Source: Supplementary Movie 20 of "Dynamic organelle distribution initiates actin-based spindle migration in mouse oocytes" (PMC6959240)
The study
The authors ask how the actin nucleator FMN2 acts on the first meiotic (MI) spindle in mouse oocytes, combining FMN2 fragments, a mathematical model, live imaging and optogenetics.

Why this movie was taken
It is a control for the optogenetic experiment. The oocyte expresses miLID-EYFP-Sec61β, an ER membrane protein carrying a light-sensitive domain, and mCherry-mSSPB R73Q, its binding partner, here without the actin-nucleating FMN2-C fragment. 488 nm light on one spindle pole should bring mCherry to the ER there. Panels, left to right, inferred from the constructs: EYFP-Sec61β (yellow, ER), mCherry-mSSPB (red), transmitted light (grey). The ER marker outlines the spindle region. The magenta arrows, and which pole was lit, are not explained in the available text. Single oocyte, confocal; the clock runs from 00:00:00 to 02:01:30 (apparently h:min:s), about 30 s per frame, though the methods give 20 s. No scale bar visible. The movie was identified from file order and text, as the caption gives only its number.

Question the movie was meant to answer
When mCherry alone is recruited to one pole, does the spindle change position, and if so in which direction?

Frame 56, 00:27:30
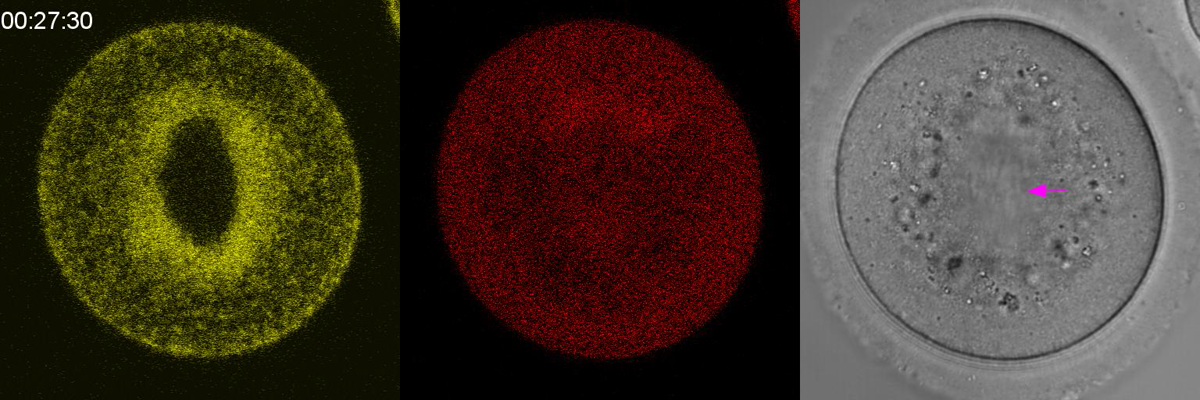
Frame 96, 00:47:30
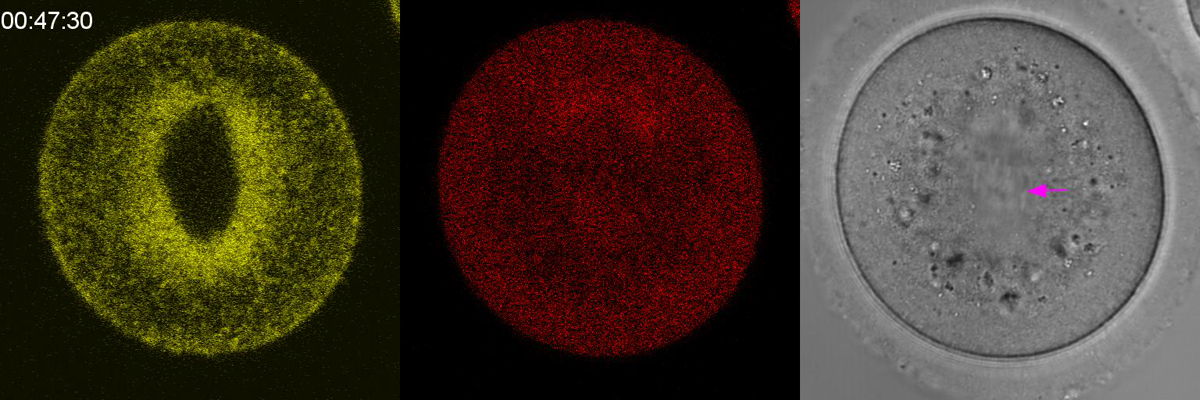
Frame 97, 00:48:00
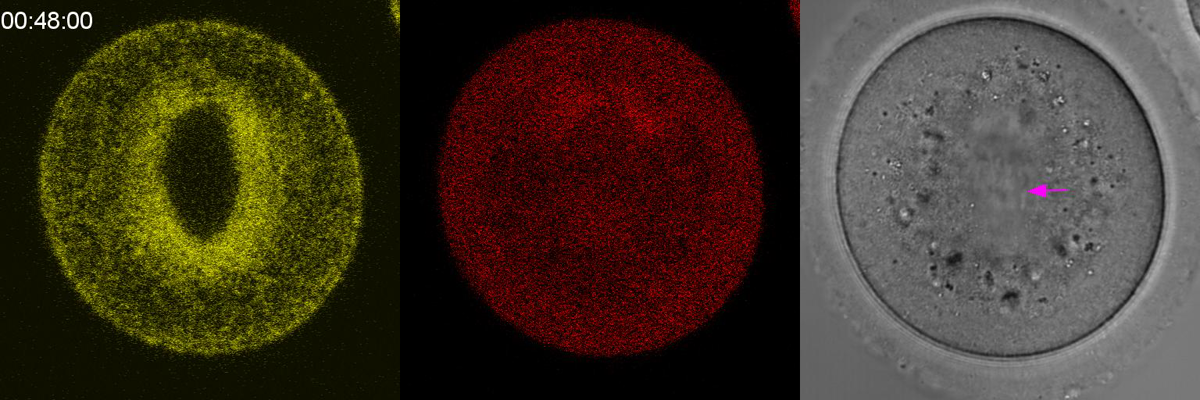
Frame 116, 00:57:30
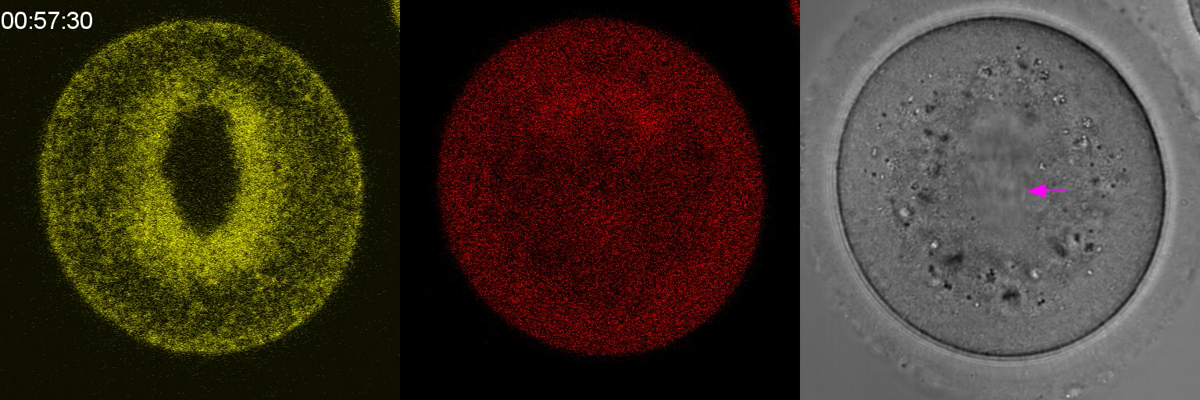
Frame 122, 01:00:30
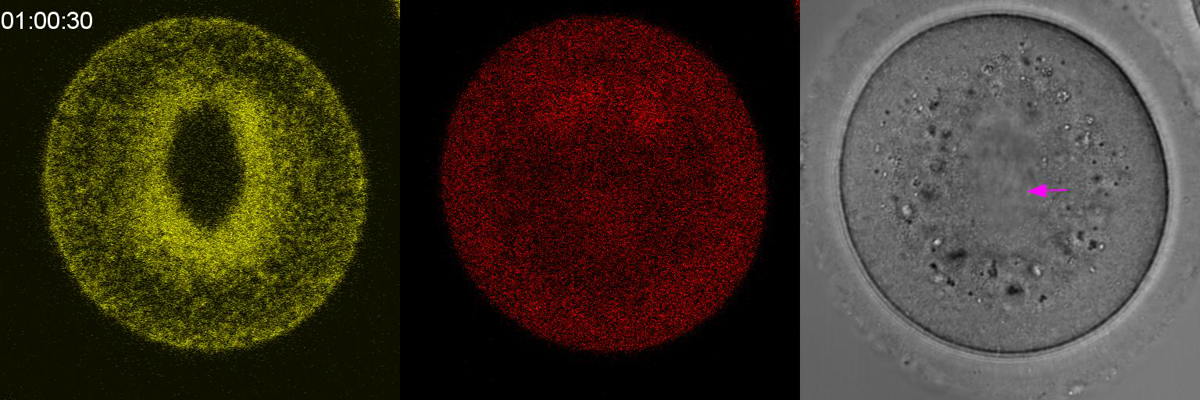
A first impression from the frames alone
Spindle creeps toward the pole that recruits mCherry without FMN2-C, after a long lag. Frames: the kymograph shows the ER boundary behind the unlit pole almost flat for roughly the first 25 minutes, then climbing toward the recruiting pole to the end. The notes put the cycle-averaged advance at about 7% of the oocyte's diameter, with the mCherry-excluding midzone row moving the same way. Established: FMN2-nucleated actin moves the MI spindle to the cortex. Inference: native migration probably drives the creep, but its direction matches the lit pole, and the companion movies in the notes move away from the recruiting pole. If that holds across oocytes, lit ER or tethered mCherry may not be mechanically neutral, and an effect attributed to FMN2-C would need correcting for it. One cell cannot separate this from chance or a pre-existing bias.

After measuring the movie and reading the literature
Control egg's spindle drifts toward lit pole
In one control mouse egg the spindle really moved about 5 µm toward the lit side, but the paper already shows this egg, and of its 19 control eggs about 10 went toward the light and 9 away.

What cannot be tested comes first. The files hold no unlit, no-miLID or Fmn2-null oocyte, no z-stack and no per-oocyte source data, so what drives this spindle and what set its direction are inference.

The creep is seen in 1 of 1 oocyte. With the oocyte centre as reference, the ER-free spindle region advances 6.6% of the diameter toward the upper pole over two hours, and both its ends advance. The oocyte itself drifts up 2.2%. Zona and cytoplasmic patches follow the cell edge rather than the ER-free region. Chromosome shadows in the mCherry channel, a second marker, rise about 5-6%. mCherry becomes enriched at the upper pole at 2.5 min, so the direction is toward the recruiting pole. Area falls about 14%, so tilt may contribute.

The "long lag" is not established. The ER outline gives an onset of 18 min (3-24), barely better than a straight line, while the same fit finds 73 min in Movie 21. The chromosome row seems flat for about 80 min, but that signal is faint here. The markers disagree.

The suggested meaning is not supported. Of two control movies, one goes toward and one away from the lit pole. The paper shows both in Fig. 5d and states roughly equal frequency. Fig. 5e reads 10 toward and 9 away of 19 (counts inferred from the bar), p = 1.0, interval 29-76%. All 21 FMN2-C spindles that moved went away. The first reader's own refutation condition is met to within the limits of 19 cells. A modest attraction is not excluded, but it would oppose the FMN2-C effect.

The best explanation is ordinary meiosis I migration, free to take either end. A starting offset may bias it: this spindle sat 1.9% toward the upper pole at the start, and migration to the closest cortex is described in PMC8077531. Against that, Movie 21's spindle lay slightly on the other side for 70 min and still went up, and Movie 22 reversed with the light. So I do not claim that offset set the direction.

The Supplementary Information legends contain no optogenetic control panel, and the peer-review passages returned do not question it. Poles were not stated to be randomised.

Verdict: real movement in one cell, uncertain timing, no support for a mechanical effect of tethered mCherry, and already reported and counted in the source paper.

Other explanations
1. Lit ER or tethered mCherry attracts the spindle: about 4%. For: direction matches in 1 of 2 control movies, and recruitment precedes most of the movement. Against: 10/9 split in 19 oocytes. A bias up to about 76% toward (or 71% away) is not excluded by that n. An attraction would oppose the FMN2-C effect, not inflate it. 2. Drift, rolling or tilt creates the apparent movement: about 5%. Against: drift of 2.2% was subtracted; zona and cytoplasmic patches followed the cell edge (6-11 px up) while the ER-free region moved 34 px; chromosome shadows moved too. For: area falls about 14%, single plane; tilt may contribute. 3. Pole choice correlated with offset: cannot be tested. Reporting summary: no randomisation performed, investigators blind to data sampling; the even split argues against strong selection.

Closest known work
PMC6959240 (opened): same oocyte, same direction and the 19-oocyte result that answers the question; only the per-frame time course of this cell is extra here. PMC8077531 (opened, passages): MI spindle migrates along its long axis to the closest cortex, force imbalance begins with slightly off-centre assembly (citing Verlhac 2000); no light recruitment. PMC6168559 (opened, passages): spindle migration before and after anaphase onset; no optogenetics. PMC6214656 (search abstract only): light-controlled spindle positioning in C. elegans embryos. Nothing is left as new biology.

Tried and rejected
First segmentation merged the cell with the frame: discarded. ER-outline tracking of Movie 22 failed because the ring is open at the poles; replaced by chromosome-shadow tracking, which shows the reversal. That shadow tracker locked on the wrong dark band in Movie 19 (y 249, near the lit edge), so its numbers there are not used. DIC patch on the spindle followed cytoplasm. Long lag: not established, markers disagree. Drift rejected as the main cause. Initial offset as the cause of direction: weakened by Movie 21.

